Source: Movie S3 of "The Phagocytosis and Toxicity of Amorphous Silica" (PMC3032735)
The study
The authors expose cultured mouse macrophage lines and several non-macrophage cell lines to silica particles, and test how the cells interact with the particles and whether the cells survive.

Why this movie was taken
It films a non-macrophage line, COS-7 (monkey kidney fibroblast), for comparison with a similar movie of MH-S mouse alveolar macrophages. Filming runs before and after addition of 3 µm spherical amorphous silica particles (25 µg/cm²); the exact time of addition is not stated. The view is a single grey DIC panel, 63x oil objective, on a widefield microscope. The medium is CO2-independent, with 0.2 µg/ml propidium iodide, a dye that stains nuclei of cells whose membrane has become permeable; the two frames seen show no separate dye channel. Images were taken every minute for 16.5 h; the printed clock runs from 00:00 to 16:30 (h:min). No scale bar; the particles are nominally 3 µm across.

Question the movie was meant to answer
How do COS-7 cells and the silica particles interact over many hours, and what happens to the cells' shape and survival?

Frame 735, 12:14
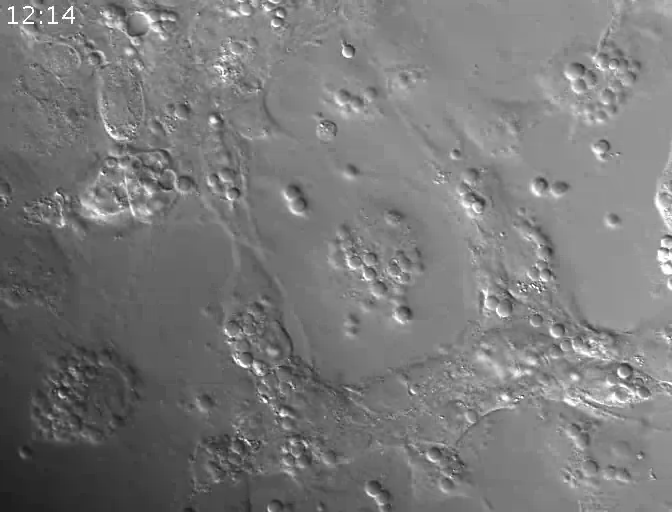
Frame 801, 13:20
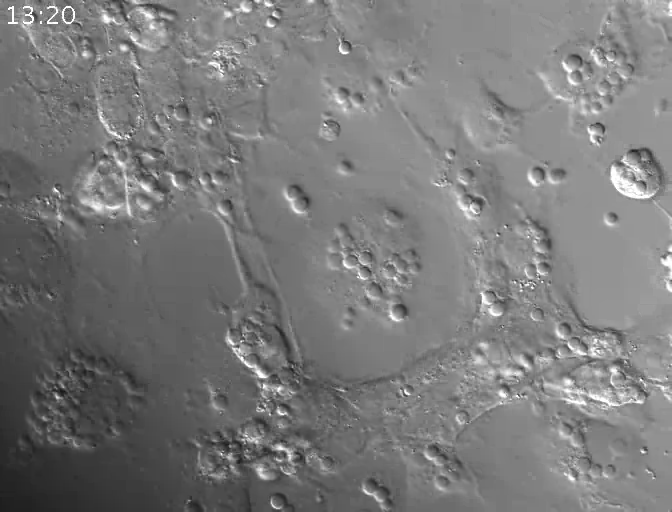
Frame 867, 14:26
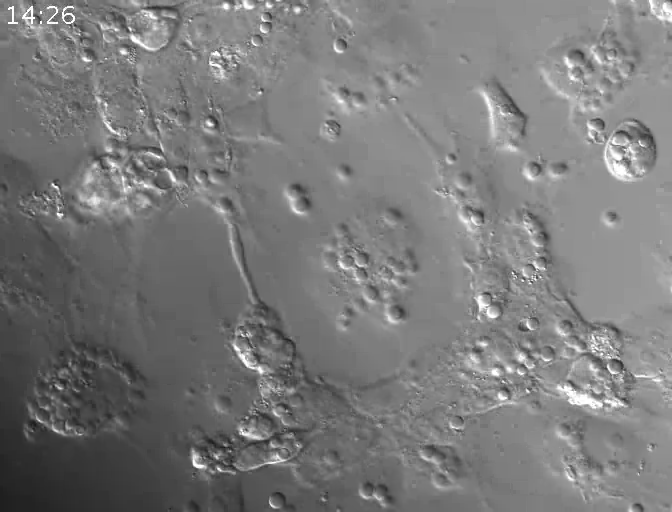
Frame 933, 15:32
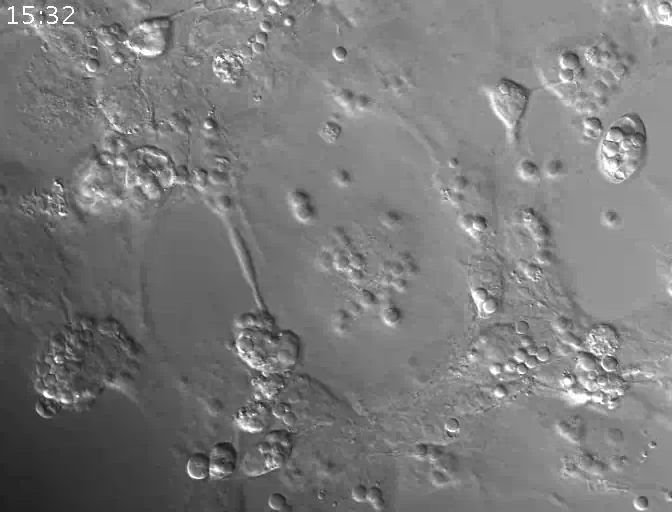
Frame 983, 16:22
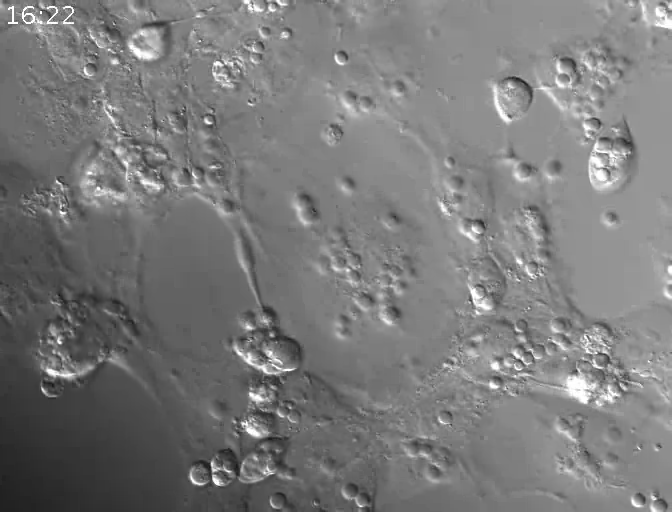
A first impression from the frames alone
A berry-like ball of fine granules builds on the cell layer and is stable for hours; the notes do not mention it. Seen: a finely granular patch beside a short row of spheres at about 10:50-11:18 becomes a rounded ball roughly two to three sphere diameters wide by 13:40-14:36. It stays at the same place to 16:28. Its grains are much smaller than the silica, so it is not a particle cluster. At 16:30 I cannot identify it, but focus has dropped and time may be missing. Inference: it could be a gathering of lysosomes or lipid droplets pushed up in a protrusion, a packaged apoptotic fragment, the contracted body of a small cell, or a cluster of expelled vesicles. Its slow assembly at a tension vertex, next to silica but without obvious silica inside, makes it unusual.

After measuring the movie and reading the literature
Grainy cell patch slowly rounds into a ball
In one film of monkey kidney cells given silica beads, one flat grainy patch at a meeting point of stretched cells slowly became a raised ball about 7 micrometres wide and stayed for over two hours, most likely because part of a cell, or a small cell, contracted; what the ball contains was not tested.

First, what could not be tested or came out against the finding. No dye, z-stack or untreated COS-7 movie exists, so the ball's contents, owner cell and any role for silica are untested. The contrast measure does not prove growth: at matched focus the ball rose 23-35%, but a second raised body, already present, rose 17-28%. The grain-turnover test is void because empty glass fluctuates too. Back-tracking of the two comparison bodies failed.

What is seen is 1 ball in 1 movie. A flat, streaky, grainy patch lies between overlapping COS-7 cells by about 6.7 h. It shifts toward the vertex by 9.7 h, becomes a bounded mottled body at 12-13 h, and a rimmed ball by 14 h that lasts to 16:28. Tracking shows no abrupt arrival from frame 563 on, though it does not follow single grains. The ball is 31-33 px wide, an in-focus sphere 13-14 px, so about 7 um. The grains are far finer than silica. In the lower-focused last frame, flat cytoplasm lies where the ball had been and a blurred raised body lies nearby, so the ball probably stood above the basal plane; time may be missing there.

Is it unusual? Two other granular bodies lie in the same view. One looks like a patch already present in the first frame, before particles; the other was round by half an hour. These links are by eye. So 1 of 3 granular bodies is seen to form after silica, and a silica effect is not shown. The two other movies, both macrophages, give no clear repeat (0 of 2).

The simplest reading is that a cell part, or a small cell, contracted and rounded (inference, about 50%). The authors say some COS-7 cells rounded up and no nuclei took up propidium iodide. A dying-cell fragment remains possible at about 25%, and Table 2 lists 5% COS-7 death at 24 h. The nearest opened paper describes blebbisomes, organelle-rich bodies left by retraction; release, nanotube and blebbing were not seen here. Contractile rounding after loss of adhesion is known, and faster.

What is left as new is only the slow, in-place rounding of one granular body beside silica-filled cells. The source text was read by keyword, and its only COS-7 table was opened. The observation stands for this one ball; the claim that it is unusual does not.

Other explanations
1. Apoptotic body, or fragment of a dying cell on the layer: about 25%. For: compact, raised, persistent; ball 3 looks like debris; Table 2 gives 5% COS-7 death at 24 h with amorphous silica. Against: forms in place over hours without break-up; no nuclei PI-positive at the end of the movie. PI does not exclude early apoptosis or a nucleus-free fragment.
2. Organelle gathering (lysosomes, lipid droplets) inside a spread cell: about 10%. For: grains lie beside silica spheres. Against: dark rim and apparent height. No dye to test it.
3. Organelle-rich large vesicle or forming blebbisome: about 8%. For: size, granules, no visible nucleus, a retracting margin. Against: no scission, nanotube, active blebbing or free motion seen; about 8 px drift in 2 h.
4. Focus drift making an existing raised body look new, as the sole cause: about 6%. For: glass focus falls after frame 800, and ball 2 sharpens by 17-28% in matched frames. Against: outline and rim change, by eye.
5. Floating debris arriving, or silica out of focus: about 1%. Against: no arrival in the sampled frames or in tracking back to 563; grains much smaller than spheres resolved in the same frames.

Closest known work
Nearest: PMC11906356 (opened by keyword). Blebbisomes average about 10 um, hold organelles, lack a definable nucleus, and DIC time-lapse shows them formed by one retraction event. Same: size range, granular content, retraction setting. Differs: here no nanotube, release or blebbing is seen, and contents are unknown.
PMC3032735 (source, opened by keyword): COS-7 rounding with silica, no PI. Same cells and process. Differs: no granular body mentioned.
PMC10165398 (opened by keyword): interphase HeLa cells round by actomyosin contraction after partial loss of adhesion, over about 15 min. Differs: whole cells, faster, no silica.
PMC12540046 (opened): commentary on blebbisomes.
PMC4490561 (not opened, abstract): beads-on-a-string apoptotic bodies without nuclear contents.
PMC7810754 (not opened, abstract): apoptotic extrusion from epithelia.
Left as new: only one slow (hours) in-place rounding of a granular body beside silica-filled COS-7 cells, a detail and not a new process.

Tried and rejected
Floating debris arrival and silica cluster (rejected: sampled frames, tracking to 563 and grain size). Focus as sole cause (unlikely from shape, but the contrast test did not separate the ball well from ball 2). Grain turnover as a sign of life (dropped: empty glass gives NCC 0.63-0.81). Texture area (failed). Colour dye signal (none: channels identical in the 4 frames tested). Template back-tracking of balls 2 and 3 (failed). Earlier wording that the grains rearrange as slowly as cytoplasm is withdrawn.

